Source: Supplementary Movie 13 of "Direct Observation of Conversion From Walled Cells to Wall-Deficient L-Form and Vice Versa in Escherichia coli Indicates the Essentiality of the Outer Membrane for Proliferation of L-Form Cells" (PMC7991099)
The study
The authors film Escherichia coli in a microfluidic device while adding and removing drugs that block peptidoglycan (cell wall) synthesis, in a high-sucrose, Mg2+-containing medium (NB/MSM) under N2 (anaerobic), and test how the outer membrane, its proteins and physical confinement affect cells during and after wall inhibition.

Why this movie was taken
It is one of a set on mutants affecting outer membrane proteins. The cells are Δpal (BW25113 background), lacking Pal, an outer membrane protein that interacts with peptidoglycan. Phase contrast, no fluorescent marker. Two panels: left, cells trapped under a 0.7 µm ceiling; right, under a 1.1 µm ceiling. Penicillin G (PenG) is present from time 0 and removed after 12 h; labels read +PenG or −PenG. One image every 10 min; printed clock (hour:min) from 00:00 to 24:00. Scale bar 5 µm (as in Figure 6). The blurred dark structures recurring across the field are braces of the device plate, not cells.

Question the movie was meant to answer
How do the shape, growth and survival of Δpal cells behave during PenG treatment and after its removal, and does this depend on ceiling height?

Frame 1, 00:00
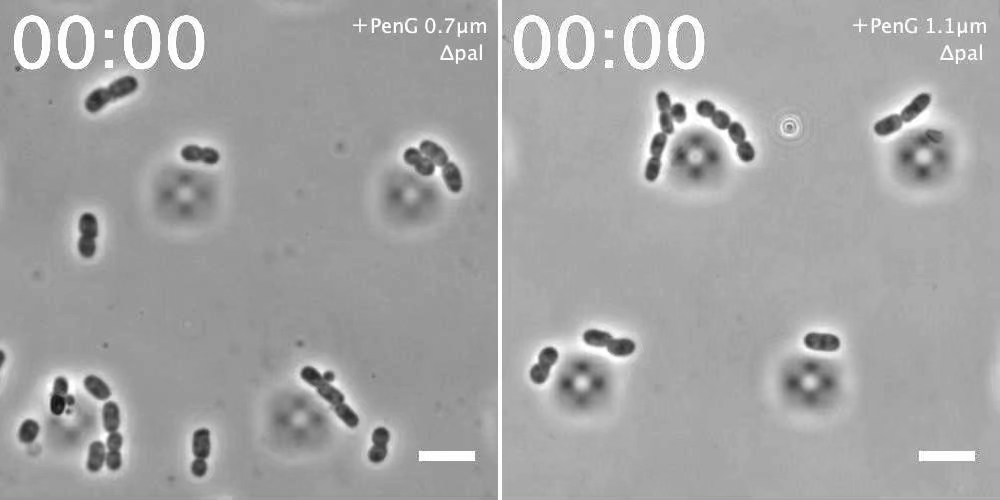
These E. coli still have the envelope that penicillin is about to challenge: an inner membrane, a thin peptidoglycan mesh that sets the rod shape and bears turgor, and an outer membrane tethered to that mesh. PenG acylates the penicillin-binding proteins that cross-link new peptidoglycan, while hydrolases keep cutting the old wall. In ordinary medium this usually ends in lysis. Here sucrose lowers the osmotic load, Mg2+ stabilises the outer membrane and N2 limits oxidative damage, which also promotes wall-less growth in other E. coli work (PMC4510147), so wall-deficient cells might survive and grow. The mutant lacks Pal, which binds peptidoglycan from the outer membrane and, with the Tol proteins, helps draw that membrane inward at division. The experiment therefore asks whether a poorly tethered outer membrane can hold such a cell together, and whether a low ceiling changes the outcome.

At time 0 the wall still governs shape, since most cells are short, phase-dark rods about 3 µm long with intact cytoplasm. Many are deeply constricted pairs, and under both ceilings some remain joined in chains bent around the braces. Chaining is known from other tol-pal mutants (PMC7391070), but constricted pairs are also common in the study's wild-type movie, so it cannot be credited to Pal loss here. A few small dark bodies beside cells under 0.7 µm could be blebs or debris, so some envelopes may already be fragile. PenG has had no clear effect yet.

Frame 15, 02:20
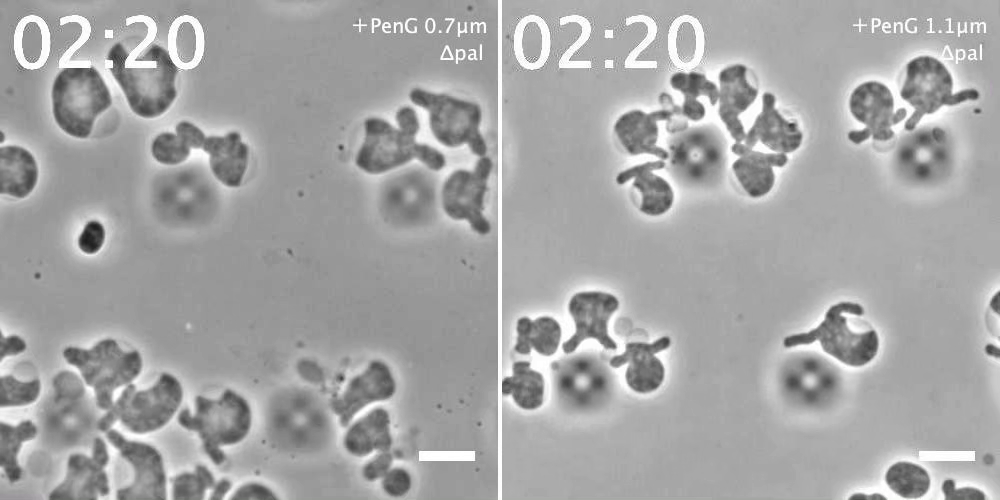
Penicillin has broken the wall's control of shape, but most of these cells keep growing instead of lysing. They first lengthened as rods, then by about 00:50 bulged from their sides, often near mid-cell, where hydrolases and blocked septal synthesis probably opened the mesh. Cytoplasm then pushed out through the breach and ballooned. The arms left on many bodies are the former rod ends, probably held by old, inert polar wall.

Pale crescents now lie between the dark cytoplasm and a thin outer rim. They are most likely swollen periplasm, with the outer membrane lifted off the inner one, and pale spheres beside some cells may be shed outer membrane. Pal is therefore not needed to survive this conversion, though weak tethering may favour the separation.

A few cells failed: some condensed and then faded to ghosts under both ceilings, and one under 0.7 µm stays small and very dark. Several bodies there are broader, with two lacking arms; flattening explains at least part of their larger footprint.

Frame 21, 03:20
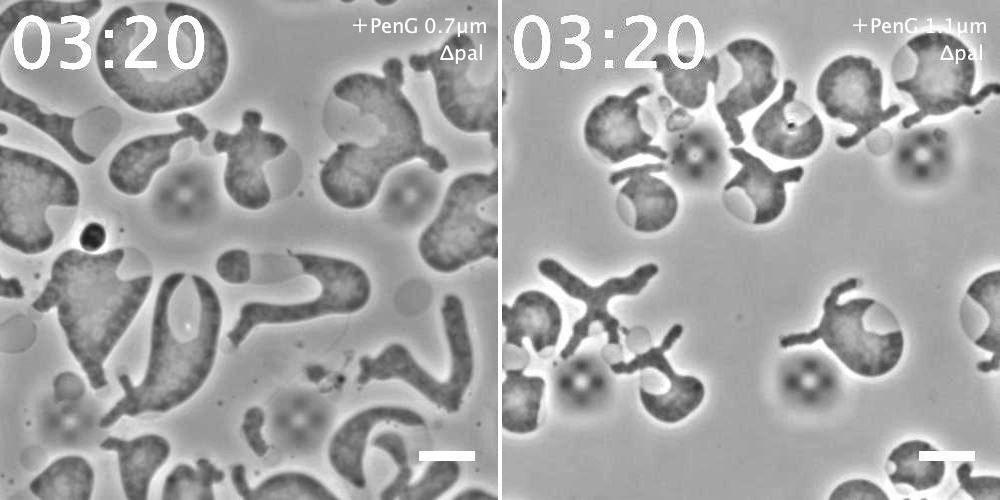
Both populations keep making cytoplasm and envelope under penicillin, but the 0.7 µm cells are now losing any defined form. Within an hour many roughly tripled their footprint, becoming broad sheets, tapered sacs and curved bands. Under 1.1 µm most enlarged too but stayed rounded, with arms. Flattening alone explains a larger footprint at one moment, not continued spreading, so this reflects growth, probably with membrane made faster than volume requires.

The swollen periplasm grows as well and indents the cytoplasm. In one 0.7 µm cell, two cytoplasmic horns closed around the pale pocket. In a neighbour, a fragment appeared abruptly by 03:10 across a pale gap inside a thin shared outline. The inner membrane has probably pinched off cytoplasm within one outer membrane, without a septum, though a thin unseen bridge could remain.

One 1.1 µm cell drew out two new arms by 02:40, so not every arm is an inert old pole. The very dark cell has not grown.

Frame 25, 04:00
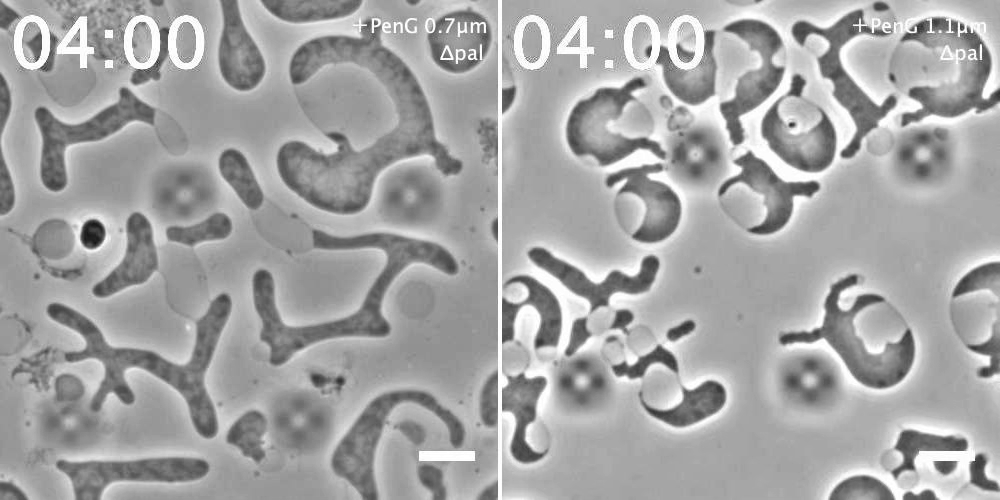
The 0.7 µm cells have switched from spreading to branching: within 10-20 minutes, several broad sheets became smooth, forked tubes about 2 µm wide. Penicillin remains present, so organised wall synthesis is an unlikely cause. More probably, inner membrane now exceeds what the cytoplasm needs and folds it into high-surface shapes. Water loss need not be invoked, because the cell with the lens-shaped pocket did not shrink: its cytoplasmic footprint rose from about 68 to 85 µm2 between 03:30 and 04:00 as it branched.

The swollen periplasm helps partition the cytoplasm. In that cell the pocket opened by 03:40, and by 03:50 three cytoplasmic pieces lay around a shared pale sac. The earlier fragment has lengthened and still shares a sac with its partner, which strengthens the case for inner-membrane fission without outer-membrane separation. The remodelling is risky: the tapered neighbour split into strips, then lysed by 03:50, leaving a ghost and debris.

Under 1.1 µm, most cells stay rounded as their pockets enlarge, but one turned angular and branched by 03:40. The low ceiling thus seems to promote the transition without being strictly required.

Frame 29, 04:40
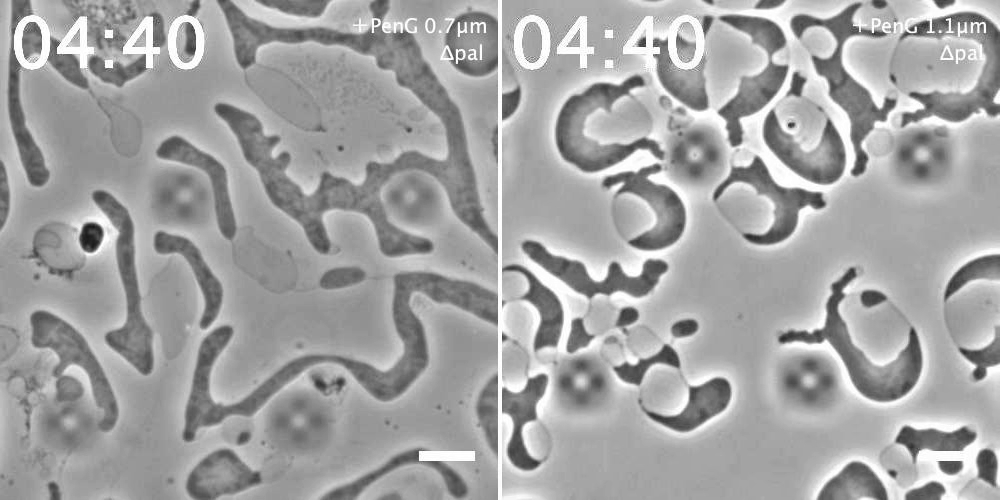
Under 0.7 µm, the branched cells are now growing as tubes and dividing without a wall-building septum. Three pieces tied to pale sacs nearly doubled in length while narrowing only slightly, and each gained about half again in footprint. Under a fixed ceiling that implies added cytoplasm. In the central cell, one arm thinned by 04:20, and by 04:30 a piece about 4-5 µm long had pinched off, which then widened. Fine threads still link it to the sac and the parent tube. They are probably collapsed outer membrane, although hair-thin cytoplasmic bridges remain possible. Excess membrane and tension could drive such fission.

The large curved cell opened into a scalloped frame with new legs, and granular material appeared in its pocket by 04:10, perhaps vesicles or leaked contents. The X-shaped cell unfolded, left the sac and split by 04:30; one product then disappeared from view, fate unknown.

Under 1.1 µm, periplasm mainly kept expanding. One cell isolated a cytoplasmic island at its pocket edge by 04:20, but the cells did not elongate comparably, so strong confinement still favours tubulation.

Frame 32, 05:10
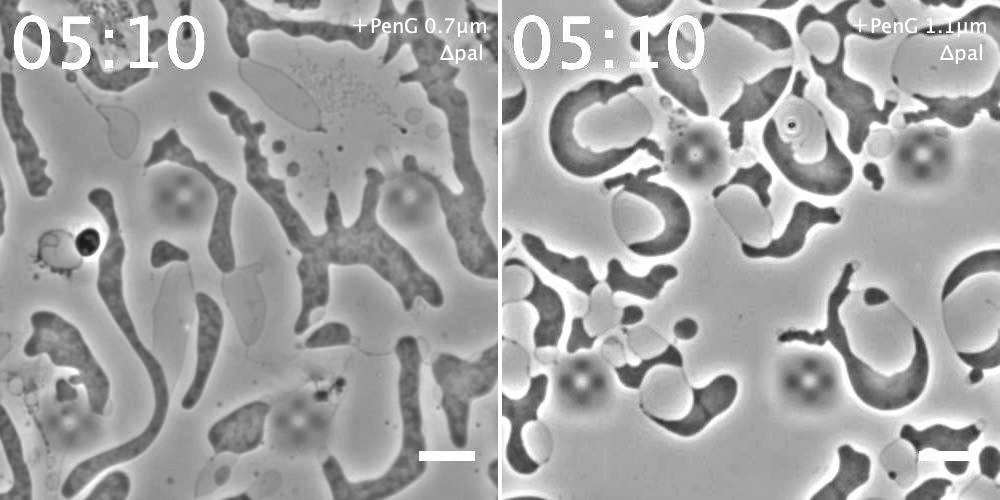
Under 0.7 µm, the penicillin-treated cells now pair rapid tube growth with repeated fission. The cell beside the very dark body stretched from about 16 to 30 µm in 30 minutes; some of that came from drawing out its broad foot, but its sustained width implies added cytoplasm. The long bent tube broke on both sides of a middle segment by 04:50, then at its upper bend by 05:00. That segment soon shortened and broadened, as if released from tension, so its narrow shape was probably held by stretching rather than by a wall. Thin threads still join some pieces.

The inner membrane also seems to bud into the swollen periplasm: ridges on the scalloped cell gave way to small dark spheres by 05:00, probably cytoplasm-filled vesicles, and its frame broke open.

Under 1.1 µm, several cells also split, some leaving pieces on opposite sides of a pale sac, without comparable elongation. Fission therefore does not require long tubes, though strong confinement still favours them.

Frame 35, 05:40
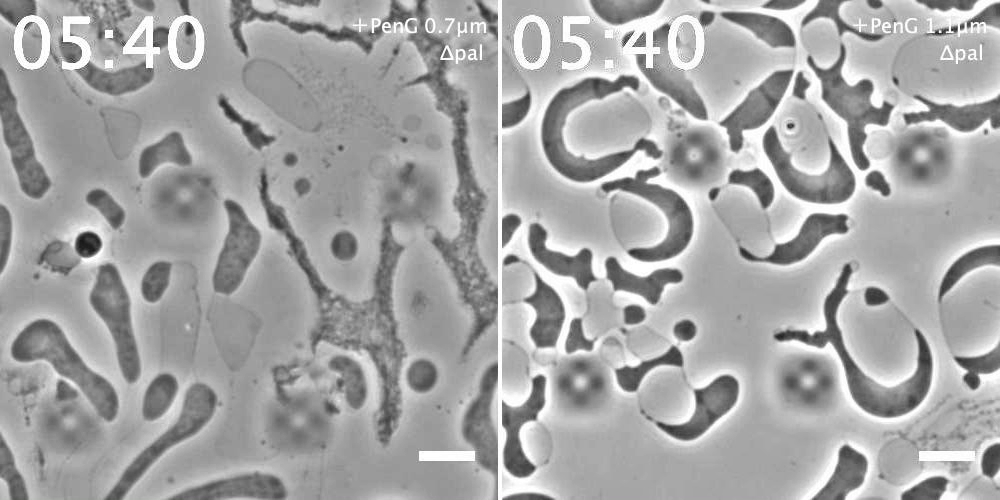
Growth under penicillin has become a survival lottery under 0.7 µm, where fission lets some cytoplasm outlive its parent. The scalloped cell shed its central ridge as a spindle by 05:20, then more pieces from its feet by 05:30, as its margins smoothed into a taut four-legged frame. By 05:40 the frame, its neighbour and the strip above had turned granular and ragged, so their inner membranes probably failed and soluble contents leaked. Spent membrane reserve and rising tension could explain this. The spindle and one foot piece instead rounded into dark spheres, evidence of sealed membranes without a shape-holding wall; other detached fragments lysed. The near-simultaneous deaths suggest hidden bridges or a shared outer membrane.

The 30 µm tube broke by 05:20, leaving shorter pieces, including a thickening club about 10 µm long, which supports release from tension.

Under 1.1 µm, most cells changed little, but one multi-piece cell collapsed into fibrous remains by 05:30, leaving its pale sac. The higher ceiling does not prevent lysis.

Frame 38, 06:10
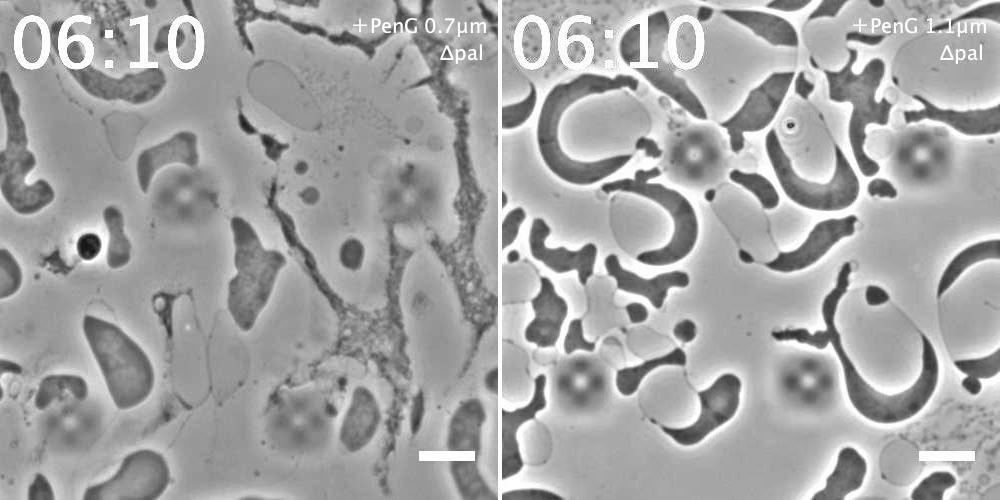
Under 0.7 µm, fission products in penicillin now face two fates: relaxing into growing sacs, or losing inner-membrane integrity. The thickening club widened from about 3 to over 4 µm while shortening from about 11.5 to 9.5 µm, and its footprint rose by roughly 30%, so recoil and growth both contribute; a small pale periplasmic cap formed at its end by 06:00. Another cell stretched into a thin arc by 06:00 and was gone from most of that path by 06:10, leaving a smooth, C-shaped fragment and a piece farther back. Breakage and recoil are likely.

Two pieces on one pale sac failed in turn: the lower shredded by 05:50, the upper by 06:00. Staggered deaths favour separate cytoplasms, while the sac outline persisted, probably as outer membrane. Rounding was no lasting rescue: the foot-piece sphere collapsed by 06:00, leaving a sliver, and the spindle-derived sphere is deforming. Other pieces enlarged, and the one beside the very dark body is now waisted.

Under 1.1 µm, most cells barely changed, though new granular debris suggests another lysis.

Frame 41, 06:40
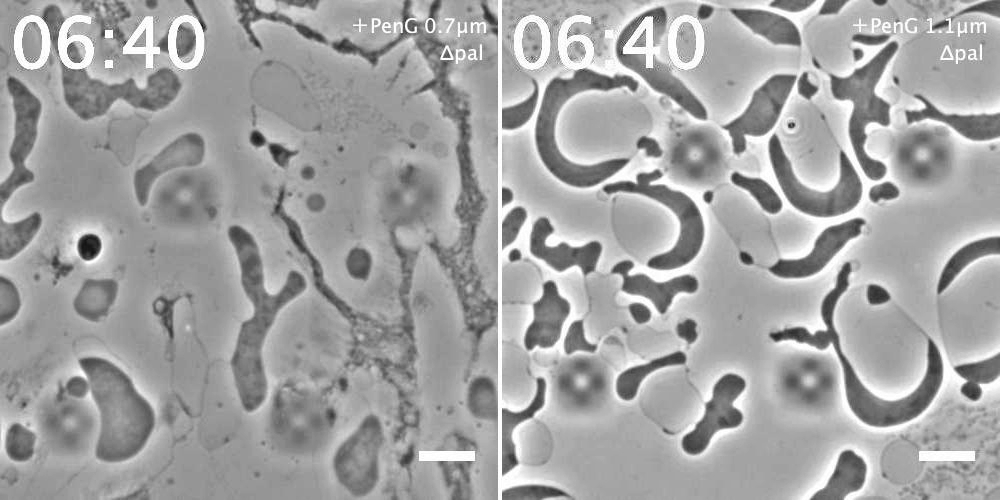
Under 0.7 µm, penicillin-treated cells that relaxed into sheets can tubulate again, so the sheet form is reversible. The angular central cell lengthened from about 10 to 17 µm as its body narrowed into a forked tube. Its footprint rose by roughly a third or more in half an hour, so growth accompanied the spreading. Renewed excess inner membrane would explain this without wall synthesis.

A waist does not guarantee division: the dumbbell beside the very dark body lost its constriction by 06:20 and became compact without a visible second product. By contrast, the curved cell at the lower brace had split unequally by then, and both pieces rounded. The club kept broadening, and the thin outline around its periplasmic cap extended. A smooth cell nearby turned granular by 06:20 and then vanished, consistent with lysis.

Under 1.1 µm, most cells held their crescents, but one peeled away from its pale sac by 06:30 and became lobed by 06:40. Contact with the swollen periplasm had probably been holding its curve; once free, its surplus membrane could fold.

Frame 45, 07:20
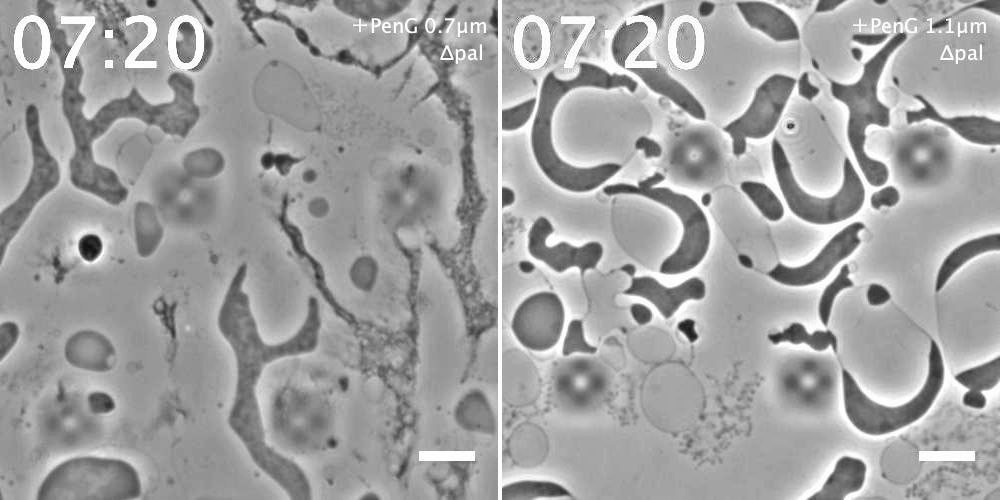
Under 0.7 µm, penicillin-treated cells still lengthen and divide without septa. The forked tube grew from about 17 to 22 µm by 06:50, partly by thinning, then ran out of view. By 07:20 its upper body had broadened around the fork, so spreading alone does not explain it and added cytoplasm is likely. The curved cell at the upper brace drew out into a waisted S by 07:10 and appeared as two compact pieces at 07:20, although the brace could hide a thread. The club slid off its thin cap outline, suggesting that the outer membrane is only loosely attached.

Under 1.1 µm, the lobed cell that had peeled from its sac and the piece still on that sac both lysed between 06:50 and 07:00. Their shared timing hints at a hidden bridge or common stress. Granular debris remained while the sac rounded up, so its membrane, probably the outer one, outlived the cytoplasm. A lobed neighbour instead relaxed into a near-sphere. The large crescent near the lower brace thinned where it met its two arms and parted from them by 07:10-07:20, all still lining one pale sac: more inner-membrane fission without outer-membrane separation. Most other crescents barely changed.

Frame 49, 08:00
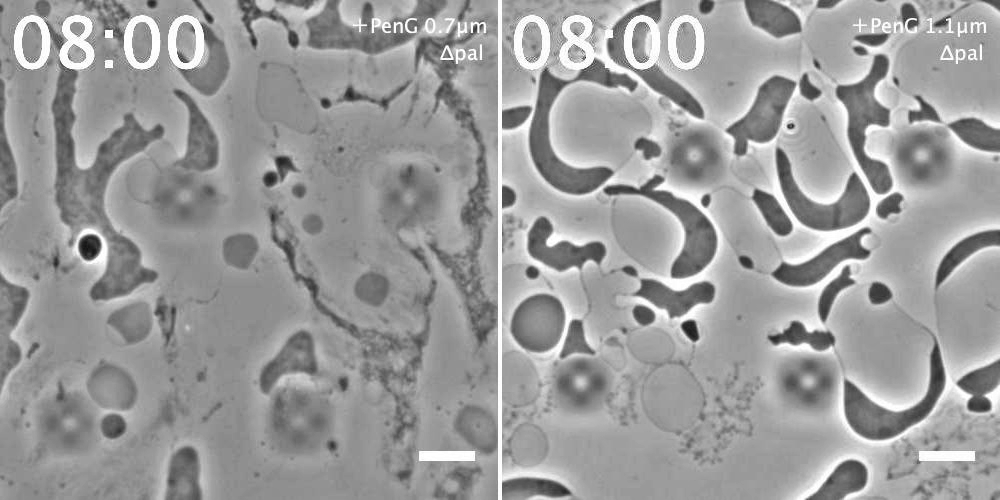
Under 0.7 µm, penicillin-treated cells keep dividing by losing branches, and each product then relaxes. Between 07:30 and 07:40 the forked tube lost its side arm, while the branched cell by the upper brace lost its hooked end. The two tubes separated without a visible septum. Both released arms broadened over the next 20 minutes, as expected if tension, not wall, had kept them slim. The upper parent's foot meanwhile advanced several micrometres past the very dark cell, through some mix of growth and sliding.

The two compact pieces from the waisted S were still joined by a hair-thin thread at 07:40, which looked slack or broken by 08:00. They stayed intact as they drifted apart, so the thread was probably a membrane remnant. One gained a small pale cap by 07:50, probably periplasm. A broad sac at the lower edge lysed by 07:30.

Under 1.1 µm, most crescents barely changed, but one branched cell lost its long upper arm by retraction or fission.

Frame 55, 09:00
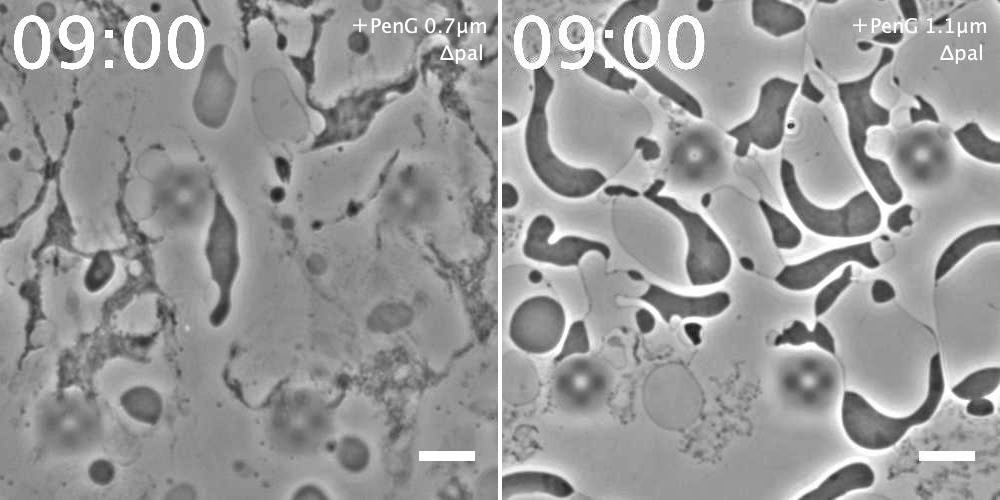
Under 0.7 µm, penicillin-treated cells are outgrowing the integrity of their inner membranes. The large branched cell grew a new leg around the very dark cell by 08:20 and enlarged its foot until 08:30. By 08:40 its whole branched body was granular and ragged, while limbs beside it had beaded, suggesting that continuous cytoplasm lets one failure spread through every branch. An upper cell followed by 08:50. The very dark cell lost its strong halo and became oval with a paler interior, so its dense contents probably hydrated or leaked; the cause is unclear.

Earlier fission spared some cytoplasm: the released upper arm stretched from about 8 to 12-13 µm by 08:40 and gained footprint, then thickened mid-body, consistent with growth. The lower-brace cell curled into a C and split by 08:40; its products are uncertain afterwards.

Under 1.1 µm, most crescents stayed intact. Two pale sacs collapsed into wrinkled remnants by 08:50, so emptied outer membranes are not permanent.

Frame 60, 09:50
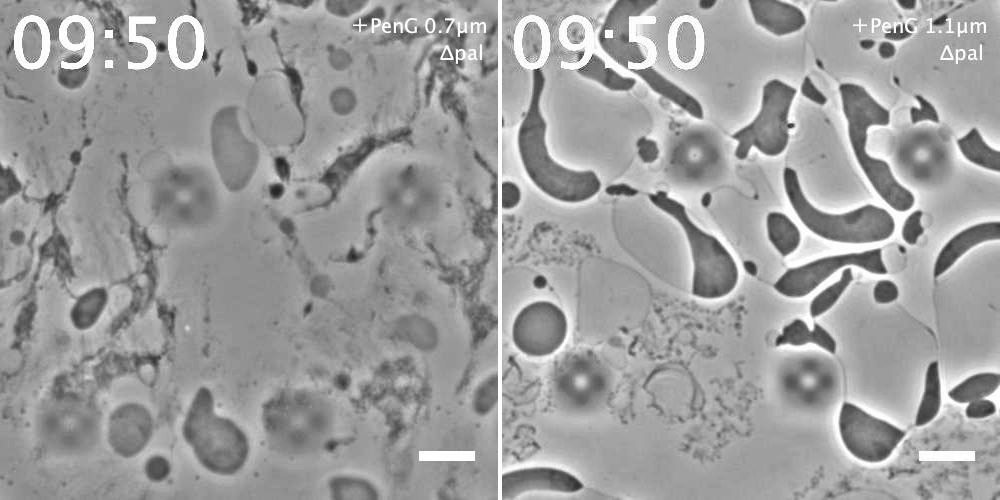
Fission and lysis under penicillin are now common at both ceiling heights, so the roomier chamber has not protected these cells indefinitely. Under 0.7 µm, the released spindle drew its tail out by 09:10, and by 09:20 the tail had pinched off as a small oval. The body then broadened into a smooth ellipse, consistent with elastic relaxation without a wall. It travelled over 10 µm, probably carried by flow, leaving a beaded trail that is probably membrane remnant. The teardrop by the lower brace stayed dark until 09:40, then abruptly became larger, rounder and paler, suggesting water entry or leakage through a failing inner membrane.

Under 1.1 µm, one crescent thinned and split unequally between 09:20 and 09:30, leaving two pieces on one pale sac: more inner-membrane fission within a shared outer membrane. Two lobed neighbours smoothed first, then lysed by 09:30 and 09:40, so rounding again gave no rescue. Another club lost its tether and compacted. An older empty sac wrinkled by 09:40, while several crescents persisted.

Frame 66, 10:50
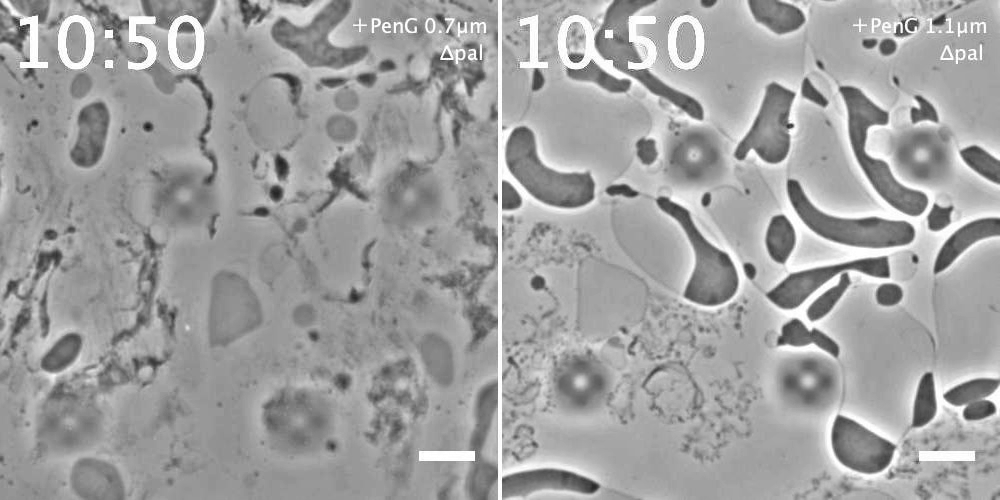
Under penicillin, some 0.7 µm cells now behave mainly as soft, membrane-bounded sacs while others still grow. A pale ellipse that had drifted in from above slid past the upper brace, became a blunt-ended tube about 9 µm long by 10:20, bent, then spread into a fan by 10:50. This rapid reversal is more like elastic deformation by flow or obstacles than growth, and shows no wall holding its form. A thin cap with a flat boundary toward the cytoplasm, probably periplasm, disappeared on the way. The pale cell by the lower brace kept a smooth edge for an hour, so its earlier paling need not mean complete inner-membrane failure. By contrast, a mottled cell lengthened from about 4 to 6 µm and nearly doubled its footprint after 10:10, gaining a slight waist without dividing.

Under 1.1 µm, one crescent lost its long tail by 10:10, then thickened; a small dark body along the former path suggests fission. A neighbouring crescent extended by about 1.5-2 µm as its bulb evened out, with little gain in footprint, so growth is uncertain. The large sphere stayed dark until 10:40 but vanished by 10:50, most likely by lysis, while most crescents persisted.

